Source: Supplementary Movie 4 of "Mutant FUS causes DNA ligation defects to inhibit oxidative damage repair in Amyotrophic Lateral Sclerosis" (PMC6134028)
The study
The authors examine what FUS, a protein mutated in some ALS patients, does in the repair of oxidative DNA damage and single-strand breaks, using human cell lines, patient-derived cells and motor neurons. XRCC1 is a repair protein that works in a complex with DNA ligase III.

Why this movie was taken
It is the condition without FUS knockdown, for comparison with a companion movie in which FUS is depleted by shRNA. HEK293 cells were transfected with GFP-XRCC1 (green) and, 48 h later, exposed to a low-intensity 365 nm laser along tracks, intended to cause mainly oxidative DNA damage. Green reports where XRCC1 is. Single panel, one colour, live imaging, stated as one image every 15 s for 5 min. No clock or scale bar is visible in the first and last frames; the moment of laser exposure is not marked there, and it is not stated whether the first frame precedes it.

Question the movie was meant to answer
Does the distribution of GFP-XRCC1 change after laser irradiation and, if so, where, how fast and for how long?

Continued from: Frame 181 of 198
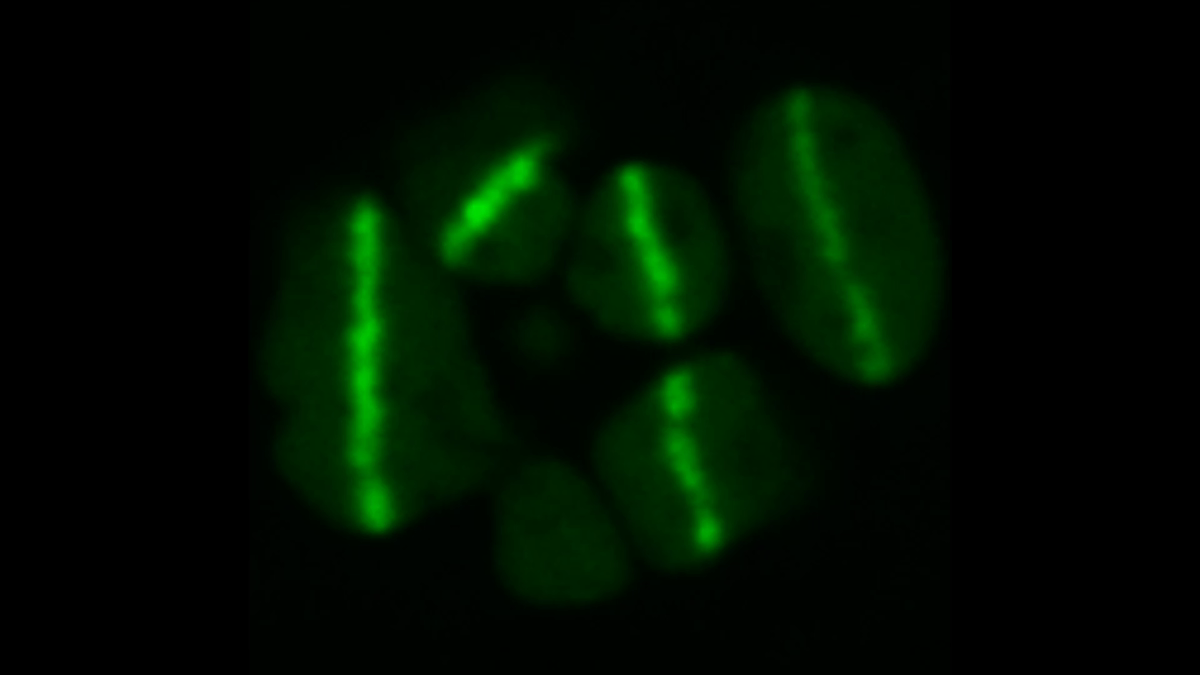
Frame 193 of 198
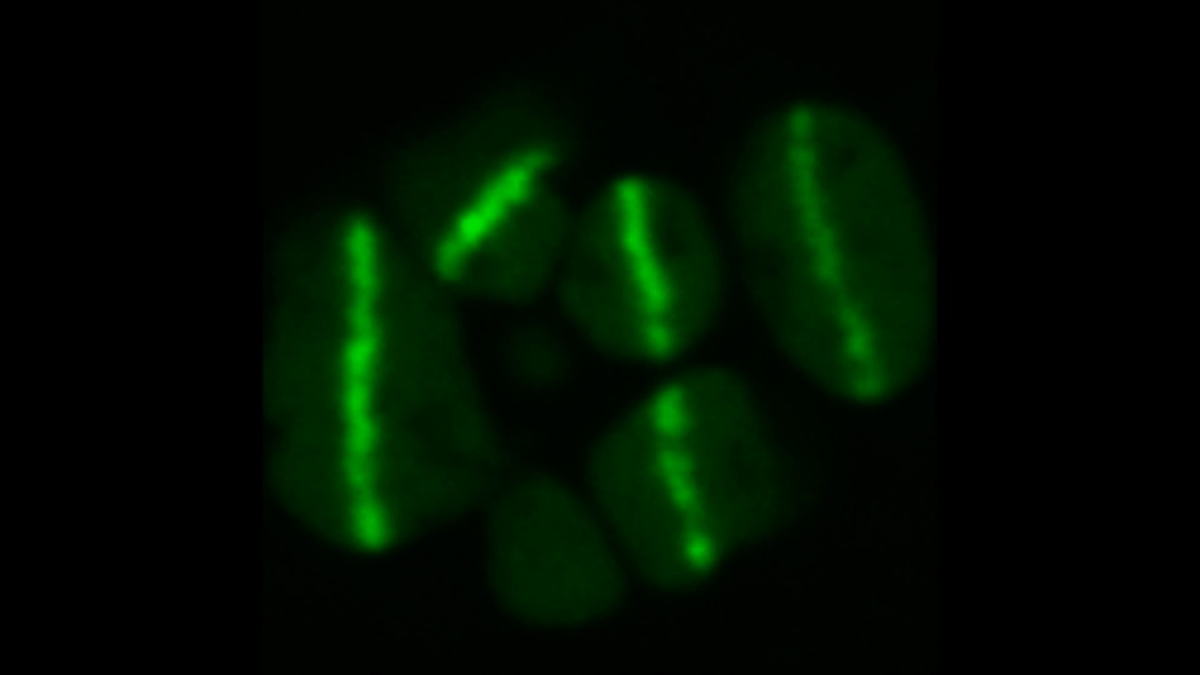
XRCC1 stays on all five tracks over these two image steps, with binding and release nearly balanced. The rightmost, large left, upper-left and middle stripes hold nearly the same strength, and the upper-left track's brightest segment and the lower-right track's break persist. The tail at the outer end of the upper-left track lengthens further past the nuclear rim, probably as tilt, deformation or focus brings more of the damaged chromatin into view. A dip near the lower end of the middle stripe becomes clearer as the field drifts, so focus could explain it as well as local clearance.

XRCC1 has now remained for about 31 image steps after appearing on the tracks, although the true interval is uncertain. With FUS not depleted, recruitment is fast and release partial. The rightmost and lower-right tracks have lost over a third of their peak and the others about a tenth to a quarter, part of it by broadening. The nucleoplasm refilled by about a tenth to a third early on and then levelled off below its starting point, and no track has cleared. In other work XRCC1 leaves such damage mostly after 30-60 min (PMC3784821), so incomplete release is expected here; persistence cannot show how much DNA has been ligated.

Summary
XRCC1 is a scaffold for single-strand break repair, held in the nucleus as a mobile reserve. At frame 1, GFP-XRCC1 is nearly uniform in the nuclei apart from small foci. By frame 7, it has moved from the nucleoplasm onto one narrow track in each of five nuclei. From other work, PARP1 detects the nicks and makes poly(ADP-ribose), which captures diffusing XRCC1; these steps are not visible here.

Tracks appear within one image step and peak by about frames 13–25, with the large left nucleus loading latest. The small trackless nucleus, joined to it by a faint neck, then loses about a quarter of its XRCC1 and levels off by frame 37, probably draining toward that track. Slow, uneven release follows, mostly before about frame 85. The nucleoplasm refills by about a tenth to a third and levels off below its starting level, while most tracks broaden by 10–25%. None clears, probably because residual poly(ADP-ribose) or unsealed nicks still hold exchanging XRCC1.

The roughly 31 steps after loading equal 7–8 min at the stated 15 s, or under 5 min if the stated duration is right, so absolute times are uncertain.

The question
Yes. XRCC1 redistributes onto narrow tracks crossing five nuclei, drawing down their free pool by roughly 30–45% (frames 1, 7 and 13). The speed is answered partly: accumulation is visible within one image step and peaks one to three steps later (frames 7–25), but the laser moment is unmarked. Duration is only a lower limit: every track persists to frame 193. Peak signal above the nucleoplasm falls by over a third on the rightmost and lower-right tracks and by about a tenth to a quarter on the others (compare frames 25, 43, 85 and 193). The movie cannot identify the lesions, show whether breaks are sealed, or reveal FUS's role without the companion movie.

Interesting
1. Nuclei differ in retention. The rightmost track loses a third of its peak by about frame 73 and then holds steady, the lower-right one declines slowly to the end, and the others keep most of their XRCC1. XRCC1 level, cell-cycle stage or damage dose could set this, although in HeLa cells the half-life of XRCC1 on laser damage did not change with dose (PMC3784821). I am confident of the difference, not the cause. Test with calibrated dose, expression normalisation, a cell-cycle reporter and PARG inhibition.

2. Tracks broaden as their peaks fall, most in the large left, middle and lower-right nuclei, where the nuclear outlines do not blur. The total on the large left and middle tracks changes much less than the peak. Damaged chromatin may be relaxing, as other work reports at laser damage (PMC12913851); depth or movement within the band could contribute. I am fairly sure of the widening. Test with a photoactivated histone along the track, z-stacks and a PARP inhibitor.

3. Off-track foci in the irradiated nuclei drop sharply as the tracks load, while the focus in the small trackless nucleus does not drop at that step. New damage probably draws exchanging XRCC1 from existing sites, as its fast turnover would allow (PMC2039748). My confidence is moderate, because focus changes also hide foci. Test with z-stacks, PCNA labelling, FRAP of foci and graded laser doses.

